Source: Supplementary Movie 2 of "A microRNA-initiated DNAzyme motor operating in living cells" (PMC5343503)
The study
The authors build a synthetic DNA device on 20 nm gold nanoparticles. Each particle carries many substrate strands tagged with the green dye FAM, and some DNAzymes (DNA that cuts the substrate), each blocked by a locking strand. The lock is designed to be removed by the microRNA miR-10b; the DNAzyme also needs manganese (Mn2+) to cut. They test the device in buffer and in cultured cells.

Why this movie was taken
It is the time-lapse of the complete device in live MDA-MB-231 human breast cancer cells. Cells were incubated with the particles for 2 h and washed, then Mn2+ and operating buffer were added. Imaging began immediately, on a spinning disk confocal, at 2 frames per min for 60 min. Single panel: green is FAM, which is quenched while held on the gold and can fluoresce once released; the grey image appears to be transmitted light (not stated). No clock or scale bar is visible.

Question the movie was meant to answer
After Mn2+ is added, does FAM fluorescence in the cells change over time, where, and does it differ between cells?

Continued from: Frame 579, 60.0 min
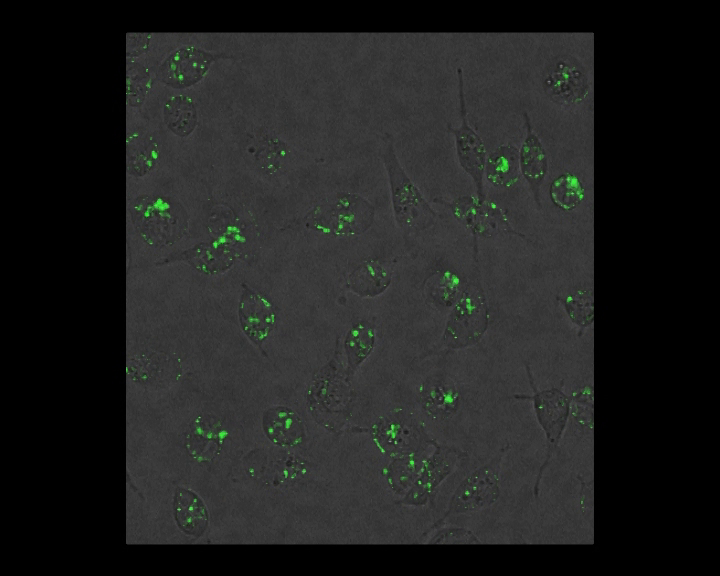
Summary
Gold-quenched FAM strands and locked DNAzymes form a machine designed to need two inputs: miR-10b to strip the lock and Mn2+ to power cutting. Each freed DNAzyme can then release many dyes. After Mn2+ was added, the MDA-MB-231 cells stayed dark for almost 14 minutes. That delay probably covers Mn2+ entry, unlocking and the build-up of enough dye to detect, and the compressed video, which discards faint colour, probably lengthens it. Two FAM points appeared at 13.9 min, a granular rounded cell brightened from about 15 to 16 min, and many cells carried puncta by 19 to 21 min.

Output then rose in nearly all cells to the end of the hour, but not smoothly. It climbed to about 32 min, stood still or slipped until about 37 min, rose by about 80% in the next four minutes, and after short field-wide dips at 42.6 and 55.4 min reached its highest level at 60 min, nearly three times that at 32 min. There was no lasting plateau. Early on, new spots appeared; later, spots also grew larger. The granular rounded cell, bright first, gained least among the bright cells. Steps shared by all cells at once are partly focus or video coding. FAM stayed in puncta and clusters, without a visible cytosolic haze, so dye or particles probably remained in endosomes or at the membrane. Most cells stayed attached without blebbing, although a few flat or branched ones drew in slightly.

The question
FAM does change with time, and the movie shows this clearly: it is absent at 0 and 13.7 min, punctate in many cells at 21.4 min, and stronger at 43.8 and again at 60.0 min. It lies in spots around granules, in central clusters and along cell margins. Cells differ clearly: the oval cell between two spindle neighbours ends with about ten times the FAM of the star-shaped cell, which keeps only specks. Compression makes exact onset times and small steps unreliable. The movie only partly addresses the cause. The paper's companion movies of single particles light up with target microRNA and stay almost dark without it, so the lock holds outside cells. No scrambled-lock, no-Mn2+ or inactive-DNAzyme control is shown in cells, so this movie cannot separate miR-10b-driven cutting from nonspecific release or moving particles. In other cells, DNase II and thiol displacement remove up to 20% of the strands from DNA-coated gold within 24 h (PMC12203632), so some background is expected.

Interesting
1. FAM never visibly fills the cytosol or nucleus. In other cells, antisense oligonucleotides (locked nucleic acid type) injected into the cytosol move to the nucleus within minutes (PMC6344898), so most detectable dye is probably confined, leaving miR-10b's access unexplained. Moderately sure at best; this video would erase a dim haze. Test with endosome markers, a galectin damage reporter and a pH-insensitive dye in uncompressed images.

2. Several cells develop rows of marginal puncta, notably the crowded group's upper cell, whose row becomes a nearly continuous bar. The round cell that settled between 9.8 and 10.8 min arrived dark, first showed FAM at about 15 min like its neighbours, and gained a rim and patch. It probably carried particles already, and some release may occur at the surface, away from cytosolic miR-10b. The pattern is clear, its location uncertain. Test with a membrane dye, z-stacks and an impermeant FAM quencher.

3. Compact cells often end brighter than thin or branched ones, such as the star-shaped cell beside a punctate neighbour. Shape might track uptake or miR-10b, or thicker cells might simply put more vesicles in the optical section. Low confidence; test by measuring whole-cell FAM, particle load and miR-10b in the same cells.

